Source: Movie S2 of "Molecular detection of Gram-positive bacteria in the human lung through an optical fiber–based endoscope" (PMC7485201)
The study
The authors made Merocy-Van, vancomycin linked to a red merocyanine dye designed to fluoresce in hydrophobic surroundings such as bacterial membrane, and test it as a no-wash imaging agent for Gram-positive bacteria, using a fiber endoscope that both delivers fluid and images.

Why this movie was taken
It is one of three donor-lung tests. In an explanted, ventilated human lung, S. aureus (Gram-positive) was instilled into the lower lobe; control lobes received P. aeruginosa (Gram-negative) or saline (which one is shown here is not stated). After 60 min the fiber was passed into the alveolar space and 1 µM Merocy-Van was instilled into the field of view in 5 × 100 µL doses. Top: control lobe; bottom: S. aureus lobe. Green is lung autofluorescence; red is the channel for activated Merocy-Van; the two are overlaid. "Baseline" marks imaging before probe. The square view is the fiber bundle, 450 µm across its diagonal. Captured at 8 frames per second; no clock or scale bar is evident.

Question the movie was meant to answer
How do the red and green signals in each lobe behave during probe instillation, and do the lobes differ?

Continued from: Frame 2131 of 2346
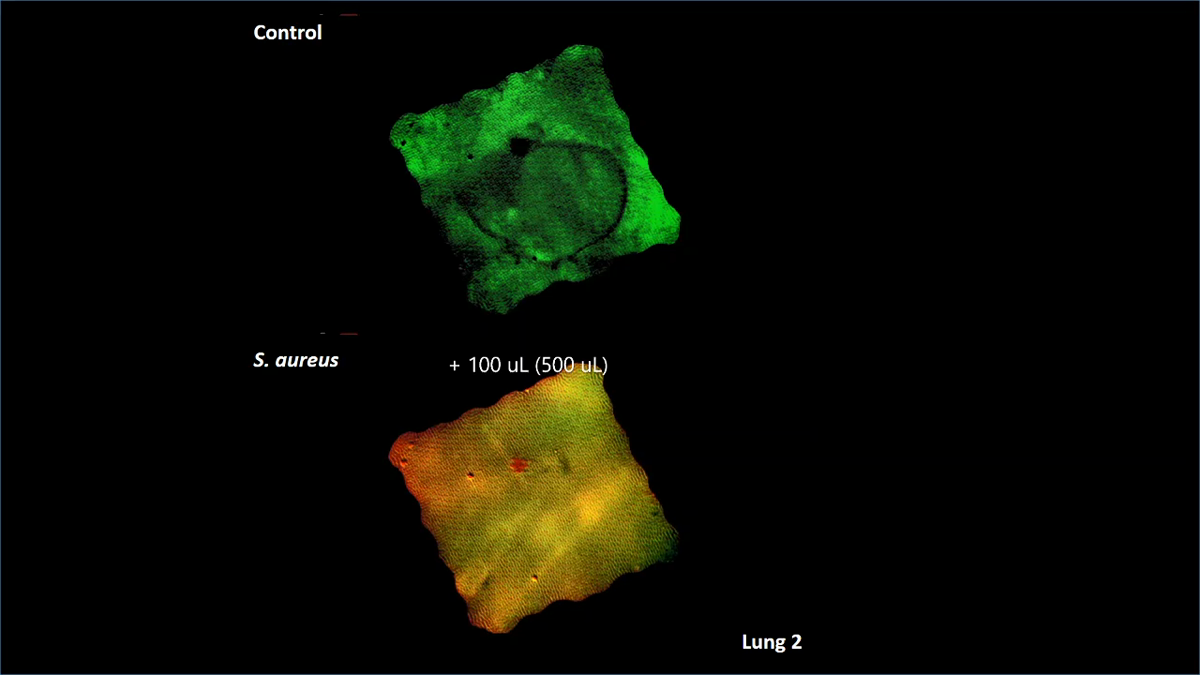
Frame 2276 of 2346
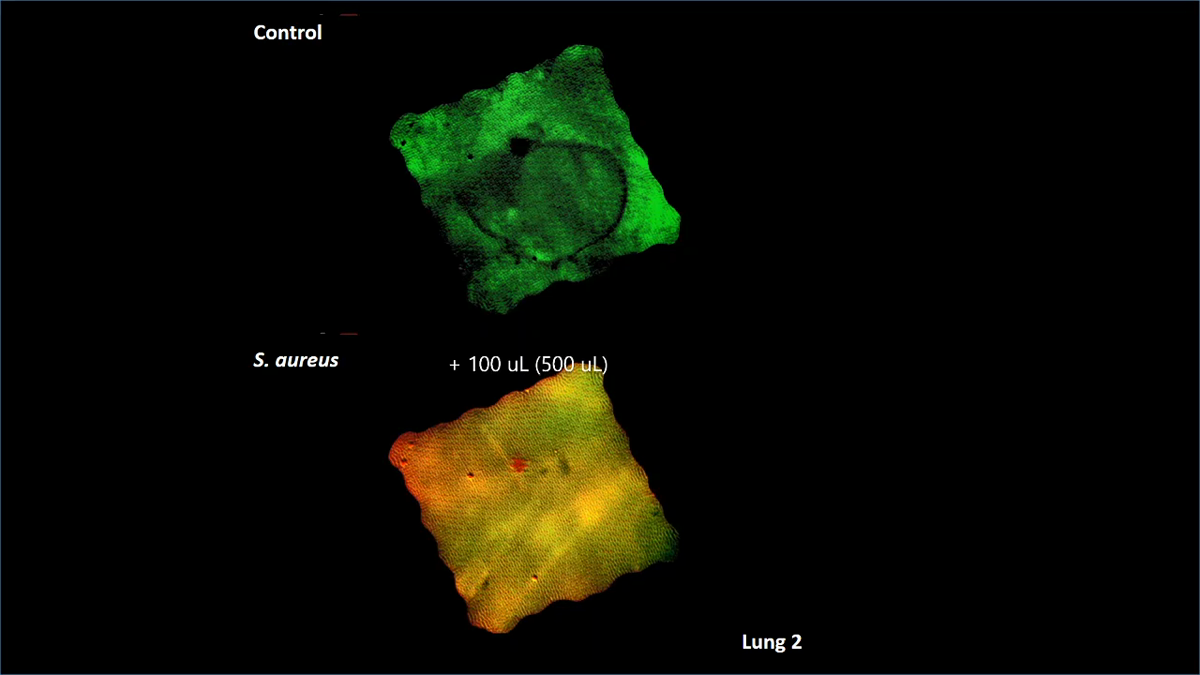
The S. aureus lobe settles back against the fibre after its final dose, and its Merocy-Van signal returns with it. Both channels complete a dip of a few per cent over the first 20 frames, rise by about a fifth over the next hundred, then begin to ease. The low point comes about 145 frames after the previous one, so this is probably the same breathing rhythm. The oblique strands, including a short one beside the large fibre defect, sharpen in place as the signal recovers. The earlier softening was therefore probably poorer optical contact, not bleaching or washed-away label.

Probe signal strengthens modestly in the probe-rich corner and the bright central patch, while the opposite corner stays dominated by autofluorescence. That stable pattern fits dye retained in membranes of S. aureus held unevenly on the wall. Probe and autofluorescence keep the same ratio throughout, so better contact explains the gain, and dye on host tissue or the fibre face is not excluded.

The control lobe is still the held image and adds nothing about its labelling.

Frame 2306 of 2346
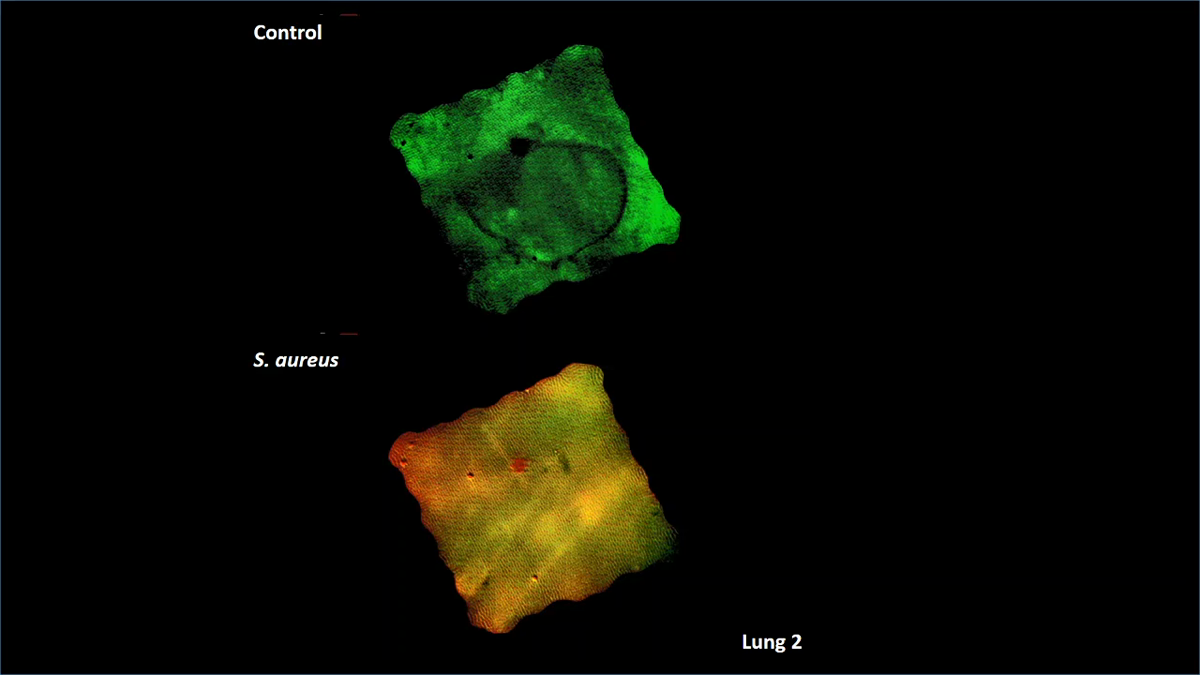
The S. aureus lobe continues the easing noted at the end of the last interval, and its recording then ends. Its autofluorescence and Merocy-Van signal fall together by about a tenth over some 15 frames, the final-dose label goes, and the picture then stops changing, so the levelling-off is a held image rather than the wall coming to rest. This fall starts about 150 frames after the previous one began, which makes another small breathing retreat of the wall likelier than bleaching or release of dye; loss of dye should thin the probe signal alone. The oblique strands stay in place, and the probe-rich corner, bright central patch and autofluorescence-dominated corner keep their relative strengths. The retained pattern still fits dye held in membranes of wall-associated S. aureus, without excluding dye on host tissue or the fibre face.

The control lobe is also a held image, so there is no new comparison.

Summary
Distal lung airspaces are lined by elastin-rich walls that autofluoresce. Vancomycin binds D-Ala-D-Ala in the S. aureus wall, and this should bring Merocy-Van's dye into membrane, where it brightens. The movie is a set of separate recordings, one per dose in each lobe, with unrecorded pauses between them; several sudden steps are only switches of recording (control near frames 137, 473, 775, 1245 and 1649; S. aureus lobe near 157, 529, 945, 1433 and 1845).

In the S. aureus lobe, fluid swept away rounded outlines and then removed all autofluorescence after the first dose. A tentative Merocy-Van tint appeared late in the second-dose recording and built along a wall strand (frames 776-921). The third-dose recording opened with signal across the view and gained more over successive dips. Later doses added little lasting signal, but the pattern persisted to the end.

The control wall repeatedly lifted from the fibre and returned around a probable trapped bubble. It showed no visible probe signal before its recording ended near frame 1950. Both lobes cycle about every 150 frames, which fits ventilation at 12 breaths per minute (PMC9951616) if the movie plays at about 30 frames per second, or some 78 s in all.

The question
The movie answers partly. The lobes clearly differ: the S. aureus lobe gains lasting Merocy-Van signal (frames 921, 1021, 1181, 1741, 2276), while the control shows only changing autofluorescence (frames 686, 1121, 1541), even when well coupled. Short-term changes in both channels follow tissue contact more than dose.

The cause is less certain. No single bacteria are resolved, the dark fibre defect also takes on probe signal, and dye on host tissue or the fibre face is not excluded. The fields differed at baseline, the control's identity is unknown, and pauses of unknown length and possible display changes prevent a dose response or binding rate. The companion movies of two other lungs show the same direction of difference, but one control there has small probe-channel patches on or beside its strands, so controls are not always clean.

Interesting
First, the S. aureus lobe's probe signal is uneven: one corner is rich in Merocy-Van with little autofluorescence, and the opposite corner is the reverse (frames 1181, 2276). Bacteria could be clustered in fluid or biofilm on the wall, but dye on the fibre is possible. Confidence is low to moderate. Test with constitutively fluorescent S. aureus and fibre-only controls.

Second, within the third-dose recording, probe signal at successive low points rose faster than autofluorescence (frames 1057, 1205, 1357), then roughly levelled in later recordings. Labelling may continue for several breaths and then fill the accessible sites. Confidence is low to moderate, because contact improved too. Test with continuous recording, logged injections and excess unlabelled vancomycin.

Third, during the final dose a body about 15 µm wide drifted roughly 110 µm across the S. aureus lobe, stopped and vanished (frames 1877-1945). It was mainly autofluorescent, so it may be a macrophage that had taken up little probe. Confidence is low. Test with a macrophage marker alongside the probe.

